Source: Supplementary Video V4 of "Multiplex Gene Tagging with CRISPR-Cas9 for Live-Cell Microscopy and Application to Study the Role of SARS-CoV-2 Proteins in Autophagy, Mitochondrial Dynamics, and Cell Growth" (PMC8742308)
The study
The authors use CRISPR-Cas9 and new donor plasmids to put fluorescent tags on up to three endogenous proteins in one human cell line, then film live cells making single SARS-CoV-2 proteins.

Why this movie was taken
It compares transiently transfected HEK293T cells making the viral protein ORF3a fused to miRFP670 (right) with cells making miRFP670 alone as control (left). Going by the text and the colours, red is histone H3.3-mRuby3 (nuclei), green is β-tubulin-mClover3 (microtubules) and magenta is miRFP670 (the transfected protein). The line also carries ATP5B-mTagBFP2 (mitochondria), with no obvious separate colour in the frames seen. Live confocal imaging; the methods give one image every 20 min for 24 h, starting 14 h after transfection. The printed counter runs from 0 to 72 without a unit; it may be image number (72 x 20 min = 24 h) or hours, which is unsure. No scale bar is visible.

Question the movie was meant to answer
How do cells making ORF3a behave over time compared with control cells?

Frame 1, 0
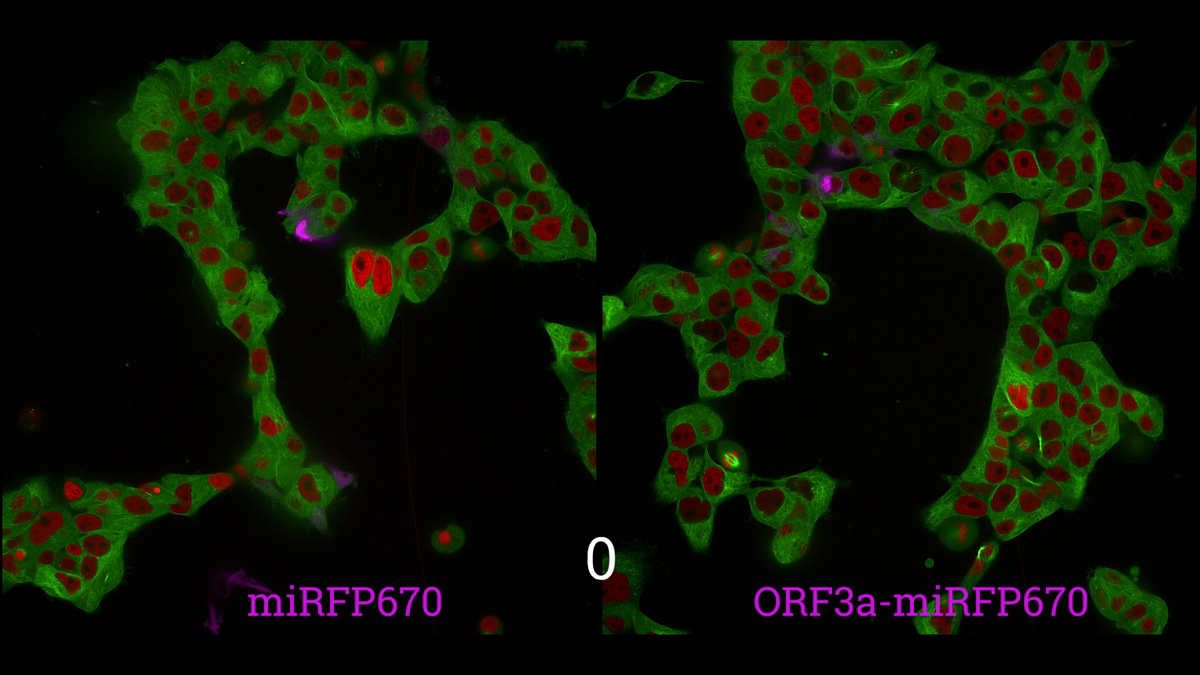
These are HEK293T cells, a fast-dividing human line that grows in adherent islands and cords. Histone H3.3-mRuby3, built into chromatin, reports nuclei and chromosomes, while β-tubulin-mClover3 shows the microtubules that shape the cell, carry organelles and form the spindle at mitosis. Because the tags sit on endogenous genes, nearly every cell carries them, whereas transient transfection puts the viral protein into only some cells, leaving untransfected neighbours as an internal comparison.

In other work, ORF3a is a membrane protein of late endosomes and lysosomes that blocks autophagosome–lysosome fusion by binding the HOPS subunit VPS39, and it can promote cell death. Free miRFP670 should simply diffuse, so the test is whether ORF3a alters cell shape, division or survival.

Both cultures now look healthy and proliferating: interphase cells have spread microtubule networks, a rounded control cell has condensed chromosomes, and an ORF3a-side cell has separating chromosome sets flanking a bright spindle. One control cell holds two large, histone-bright nuclei, probably after failed cytokinesis. Few cells show miRFP670; on the ORF3a side it is concentrated in a compact spot, perhaps endolysosomal membranes. Some control signal lies in shapes lacking clear tubulin or histone, possibly dying cells or debris, so toxicity cannot yet be attributed to ORF3a.

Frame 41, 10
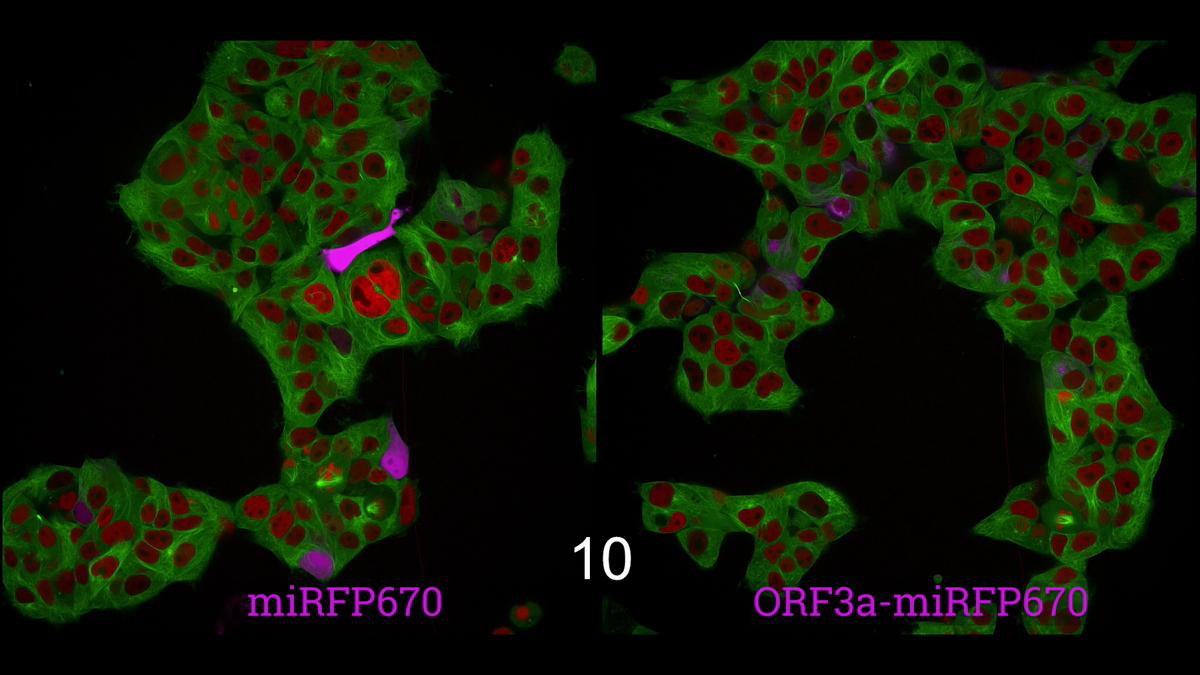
The control cells are knitting into a broader sheet. Their islands spread and touch, closing the gap at the top, and the culture grows from about a third to nearly half of the view. If the counter numbers 20-minute images, as the methods suggest, this takes a little over three hours, too short for much growth by division. Spreading, migration and cell–cell adhesion, with some cells moving in from outside the view, probably do most of the work.

The brightest miRFP670 control cell stays active, shifting from a compact to a crescent and then an elongated form between neighbours, and two lower cells become filled with reporter. This corrects my earlier suspicion about these shapes: at least these are probably living cells accumulating diffuse miRFP670. The binucleate cell is absorbed into the sheet but keeps both nuclei.

On the ORF3a side, the fusion protein stays dimmer and patchy, with a persistent compact focus consistent with membrane retention. Spindles still form, small islands join, and this culture spreads slightly too, but the large gap stays open. With so few expressing cells, starting layout could explain that difference, and no clear ORF3a-linked death is visible.

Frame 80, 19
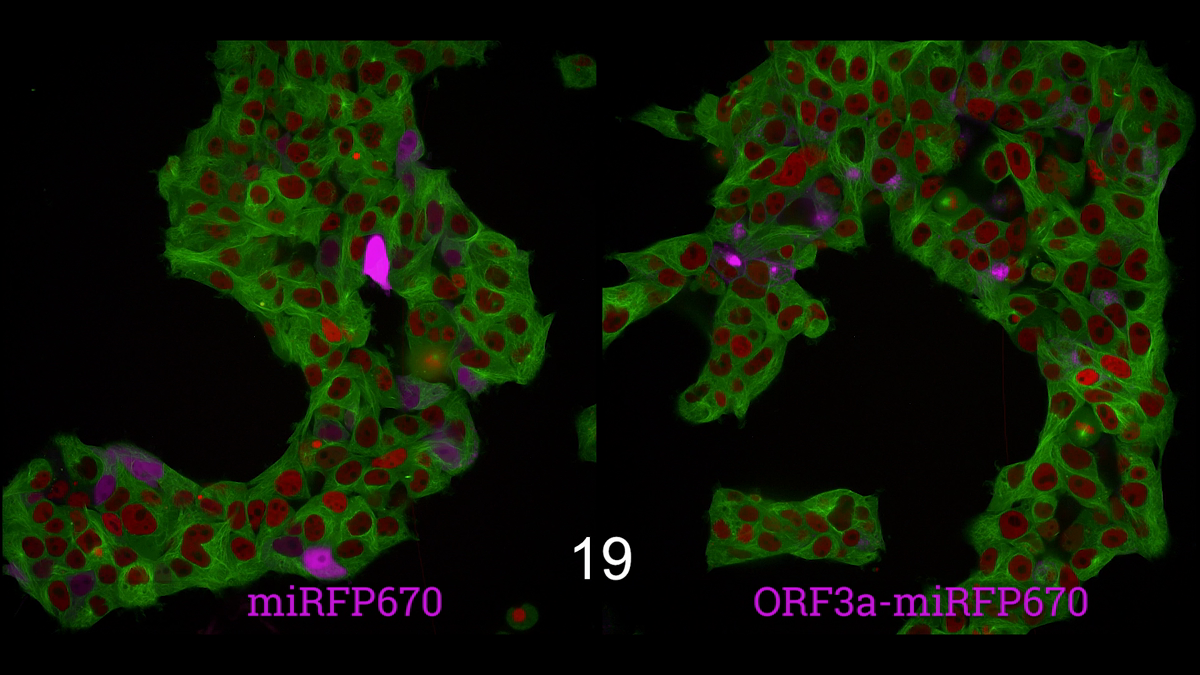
The large binucleate control cell enters mitosis with both chromosome sets together. Between about 13 and 15 its chromatin condenses, and the cell rounds and pulls away from its neighbours, opening a gap. Its chromosomes then scatter among bright microtubule arrays instead of forming one plate, and at 19 it is still a blurred dome partly above the focal plane. A tetraploid cell with extra centrosomes would probably build such a multipolar spindle and be delayed. A normal neighbour separates its chromosomes meanwhile, and the control cords thicken into a continuous band.

Free miRFP670 now fills more control cells, including their nuclei, as expected for a diffusible protein. ORF3a-miRFP670 instead gathers into brighter compact foci beside nuclei in several cells, which strengthens the case for membrane retention, probably on endolysosomes. Those cells mostly keep spread microtubules. A hole opens within the ORF3a-side sheet near rounded cells, but division or detachment could explain it, so toxicity remains unproven.

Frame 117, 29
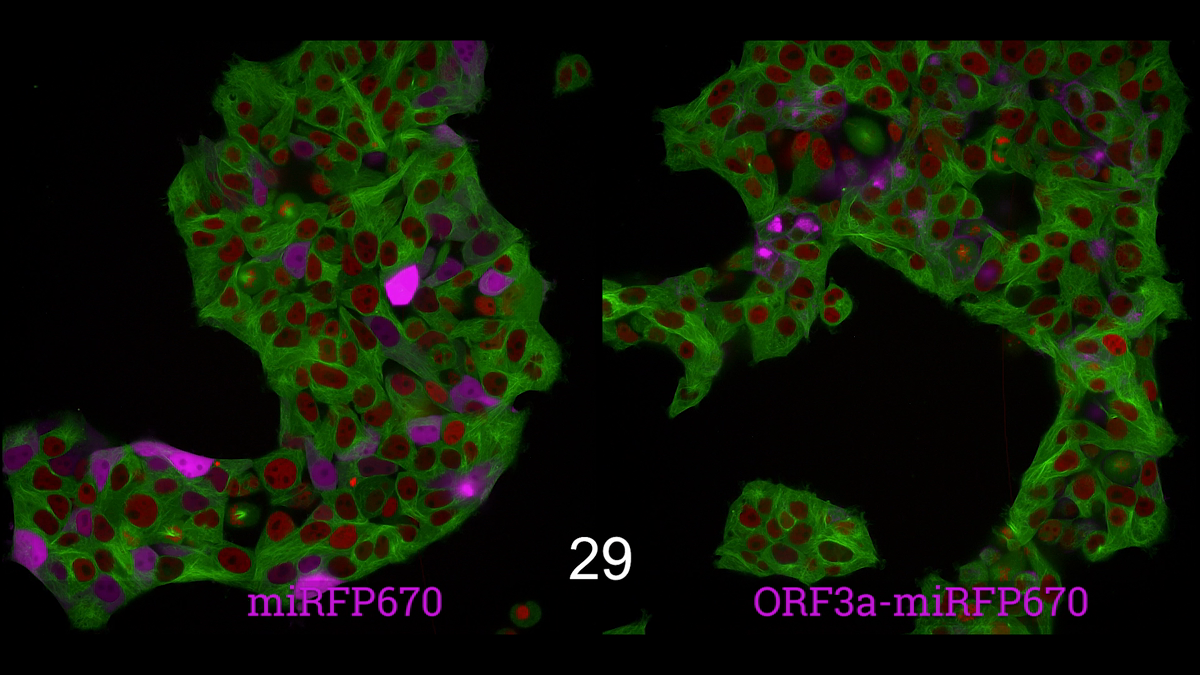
The big formerly binucleate control cell is held in mitosis. It stays rounded from before 19 to about 27, first with chromosomes in patches, then around 24 striped between spindle microtubules, then clumped again, and by 29 it has left the focal plane or finished; no clean division is visible. A smaller neighbour is in apparent anaphase at 24 and no longer rounded there by 26. Unattached chromosomes on a disordered spindle probably keep the checkpoint active. Another control cell, at the lower left, holds a several-armed spindle with scattered chromosomes from 25 to 28, then flattens to a small spindle remnant at 29, so it seems to be leaving mitosis.

Around them the control neck thickens, the gap beside the brightest reporter cell closes, and many more cells fill with free miRFP670.

ORF3a-miRFP670 keeps building compact, brightening foci in a cluster at the junction of two cords, consistent with membrane retention. Spindles still form on this side, and at 29 one rounded cell with condensed chromatin is ringed by fusion signal, on its own membrane or its neighbours'. A large cell without visible histone tag rounds up in a hole around a star-shaped aster at 28, so it is probably dividing rather than detaching. This culture stops gaining area after about 24 and its left cord thins, while the control keeps spreading; slower expansion is suggested, its cause unproven.

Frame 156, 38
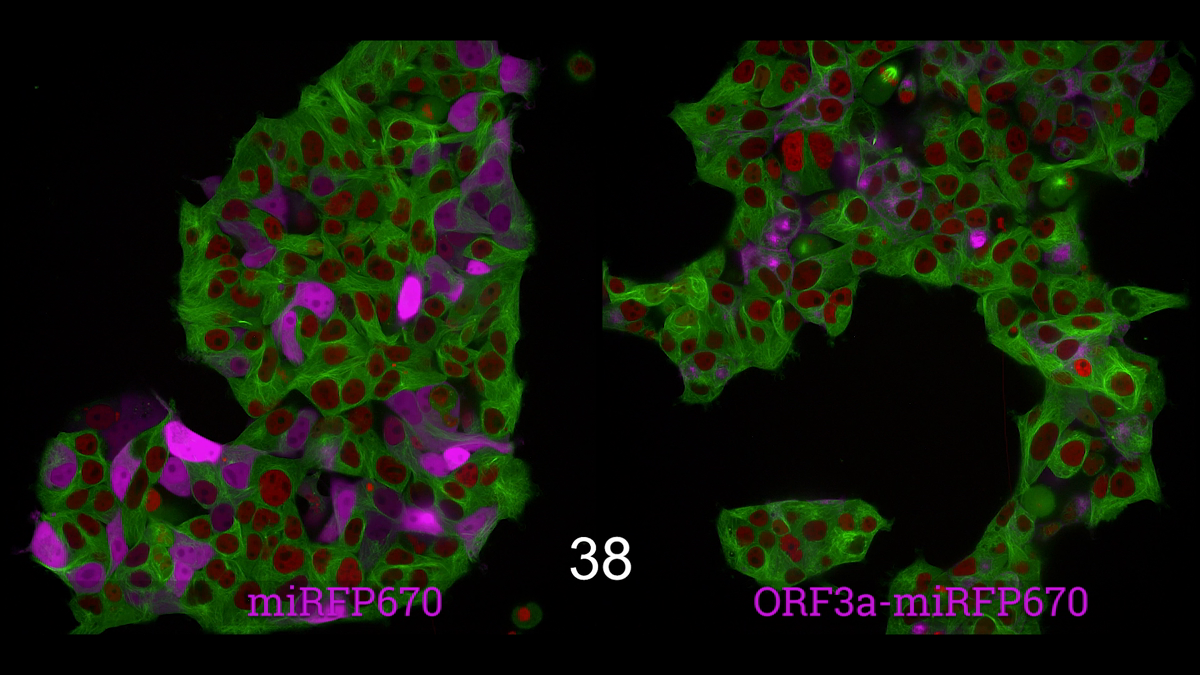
The control culture is still proliferating and packing into a continuous sheet while more cells fill with free miRFP670. Plasmid expression is probably accumulating and being passed to daughters. The control cell with the several-armed spindle has divided: re-forming nuclei appear at 30, and from 31 a cluster of small nuclei lies there, probably three or more, as a multipolar division would leave. A different cell beside the small gap holds a spindle at 30 and becomes two nuclei flanking a bright tubulin focus at 32; the gap then closes by 34. By 36–38 a reporter-filled cell surrounds a small round neighbour with speckled histone.

On the ORF3a side, the rounded cell without histone tag respreads by 30 and a bright tubulin bar, probably a midbody, persists beside it from 31, so its hole came from division. Two unusually large, histone-bright nuclei stay side by side through 38, probably a binucleate cell; the control had one too, so ORF3a need not be the cause.

Next to it, several expressing cells, each with its own focus and outlined by ORF3a-miRFP670, draw together into a smooth-edged dome by 38. The outlines suggest that some fusion protein sits at the cell surface, as reported in HEK293 cells (PMC9910834). A small expressing cell with compact, histone-bright chromatin and a separate fragment is left alone in another hole from about 36, perhaps dying. Spindles at 36–38 show that division continues, but the left cord shortens and the small island hardly expands.

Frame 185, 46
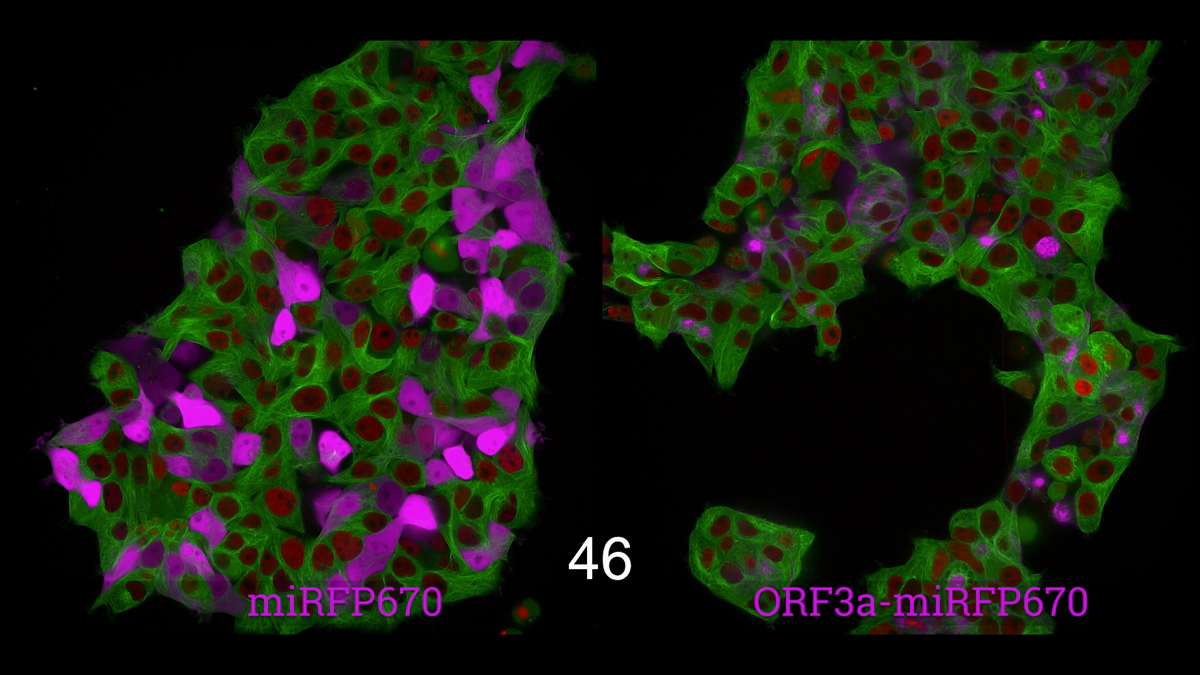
The control cells close the bay between their upper and lower lobes, mostly by about 45, and become one broad sheet. Edge cells from both lobes spread across it, so migration and adhesion probably fill the bay while proliferation supplies cells. Free miRFP670 brightens in many cells, notably along the outer flank, where most keep broad, spread shapes, so high reporter levels alone do not prevent attachment. A rounded cell among them with central chromatin at 46 is probably in mitosis.

On the ORF3a side, one strongly expressing cell packs the fusion protein into a grainy cluster beside its nucleus. Between 41 and 46 the cluster roughly triples in area and dents the nucleus into a crescent, while the cell stays spread and faintly outlined. Such a cluster could be swollen or crowded endolysosomes. A second grainy cluster beside the right-hand cord belongs to a cell lying partly above focus.

The small isolated expressing cell stays compact with bright chromatin until 43; by 44 its focus is gone and bright chromatin pieces remain, so it is probably dying, though one such cell does not show that ORF3a is the cause. The neighbouring dome of expressing cells persists, its inner borders still outlined. The small island draws in its pointed end with no obvious gain in nuclei, the right-hand cord stays thin and the central gap stays open.

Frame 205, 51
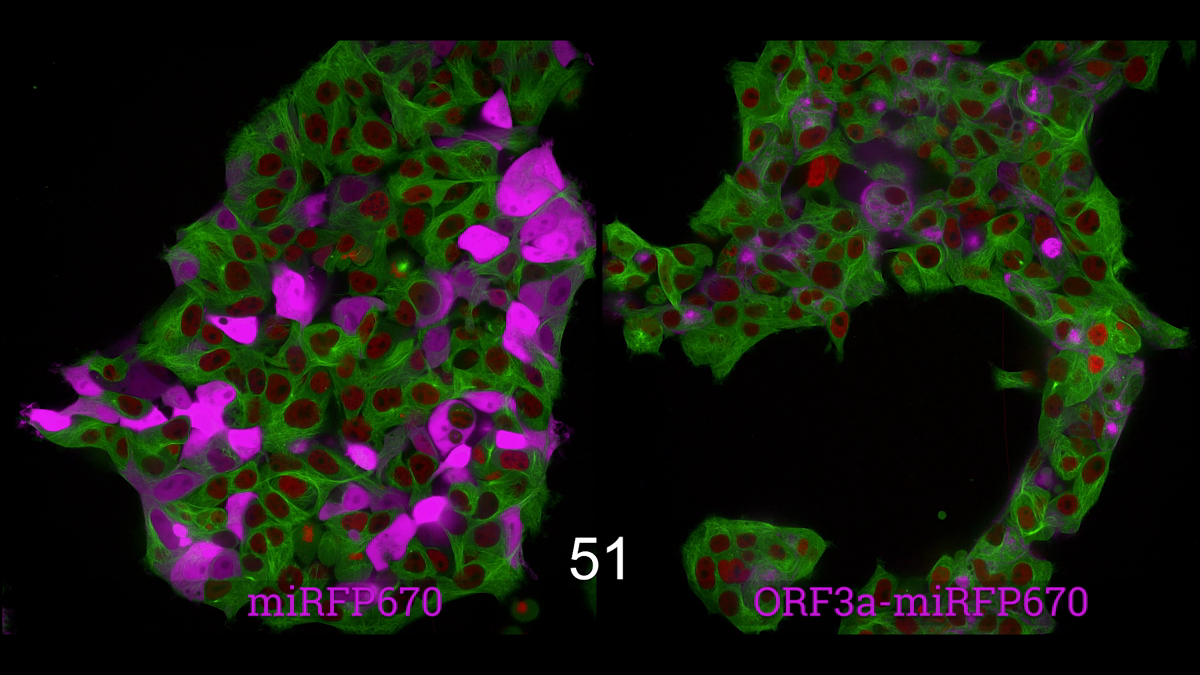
The control cells keep dividing as their sheet spreads. The rounded cell seen at 46 is gone by 47, probably having finished mitosis. An interior cell holds a chromosome plate at 48, has two separated sets at 49 and flattens by 50. Two other rounded cells show a star-like aster ringed by chromosomes. The one near the outer flank condenses its chromosomes by 48, shows the star at 50 and has two chromatin masses at 51, so its star was probably a bipolar spindle seen end-on; the interior one, star-like at 50, is still in mitosis. The reporter-filled cell still holds its small, non-expressing, nucleated guest, as a crescent at 47 and almost a complete ring by 49–51, which could be a cell-in-cell structure (entosis) or wrapping in one optical plane.

On the ORF3a side, several cells along the right cord form compact spindles at 47–49, and a rounded cell there, with a chromosome plate since about 40, is apparently two daughters by 48. Proliferation clearly continues, though that mitosis was slow. The rim straightens into a smoother arc, probably under edge tension, without closing the gap. The strongly expressing cell keeps its large perinuclear cluster against a crescent nucleus and draws out into a spindle shape, still attached. The grainy cluster beside the cord shrinks and is out of view by 51, by leaving focus or dispersing.

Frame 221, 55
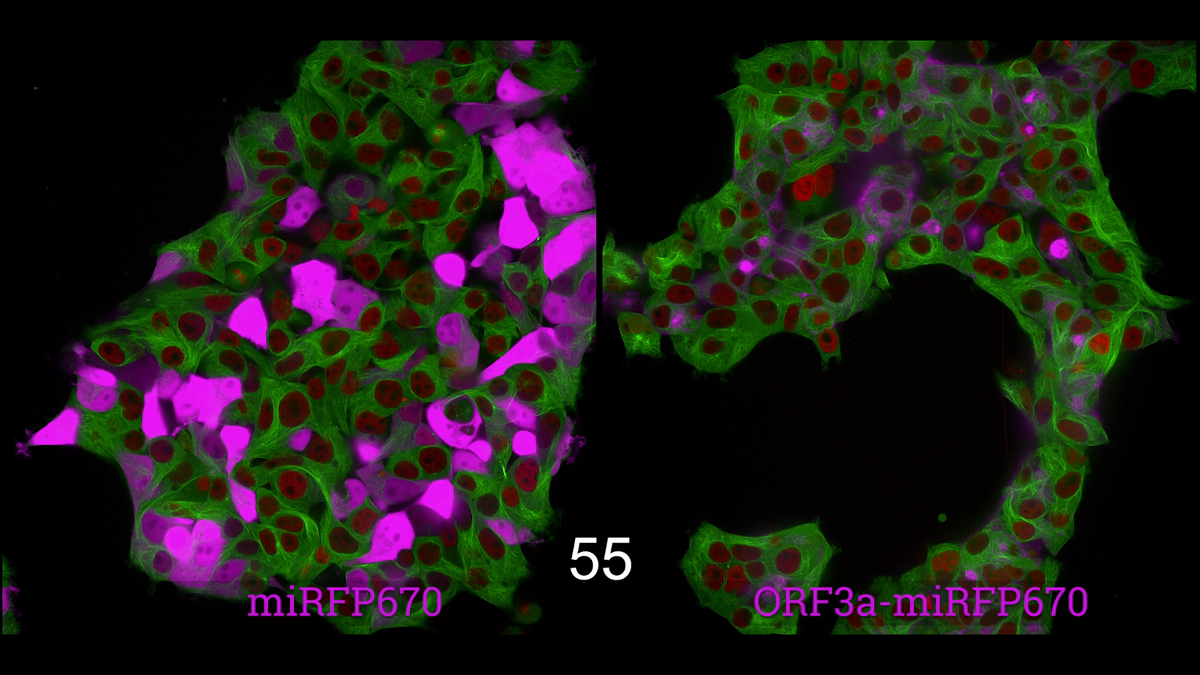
Control cells continue to divide, and both earlier "star" figures prove productive. The interior cell with a star-like aster separates its chromosomes around 52, so it was probably a bipolar spindle viewed off-axis, and the flank cell's daughters stay joined by a bright midbody bar at 53–54. A faintly miRFP670-positive neighbour shows an aster ringed by chromosomes at 52, a plate at 53–54 and apparently two sets by 55, so carrying the reporter does not block mitosis. That sequence takes about an hour with 20-minute images, normal for human cells, which supports reading the counter as image number.

One reporter-filled control cell still encloses a round, non-expressing body whose histone signal looks weaker by 55. Its persistence favours entosis, perhaps with degradation under way, although a focus shift could also dim it.

On the ORF3a side, the cell with the large perinuclear cluster stays attached and drawn out; the cluster no longer grows but still presses its nucleus into a crescent. Smaller perinuclear foci persist in others. The cell projecting into the gap draws back toward the cord, and the gap remains open. I see no new cell death here that could be tied to ORF3a.

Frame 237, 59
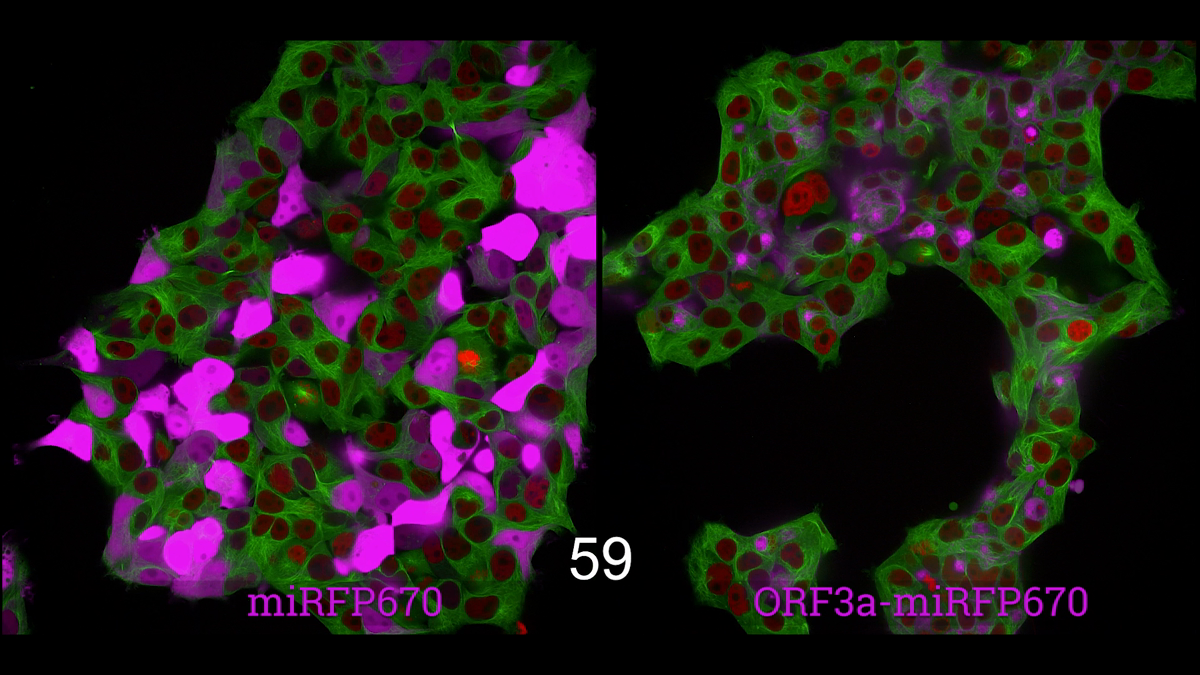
The control culture keeps dividing. A non-expressing interior cell rounds up with a bright spindle at 56–57, and by 58 the spindle lies between what look like two separating chromosome sets. A second cell nearby shows a spindle by 59. Beside a reporter-filled cell, blurred chromatin sharpens at 58 into an intensely bright, compact mass within radiating microtubules. It is probably a mitotic cell coming into focus, perhaps slow to align its chromosomes. The suspected entosis is less secure, because by 59 the enclosing reporter cell no longer forms a complete ring around its guest.

On the ORF3a side, foci brighten in several cells and one now appears in the small island, consistent with continued membrane accumulation. The cell with the large perinuclear cluster loses its drawn-out tail: thin strands still tether it at 57, and by 59 it has pulled up into a small body while a hole opens beside it. This is retraction without visible cell loss. Beside another compact focus lies intensely bright, irregular chromatin, with small fragments around it and no spindle, and a similar lump lies in the lower cord. These look more like dying cells or engulfed remains than mitoses, though similar bright remains occur in the control. The lower cord spreads toward the island, so the tissue can still move, but the gap remains.

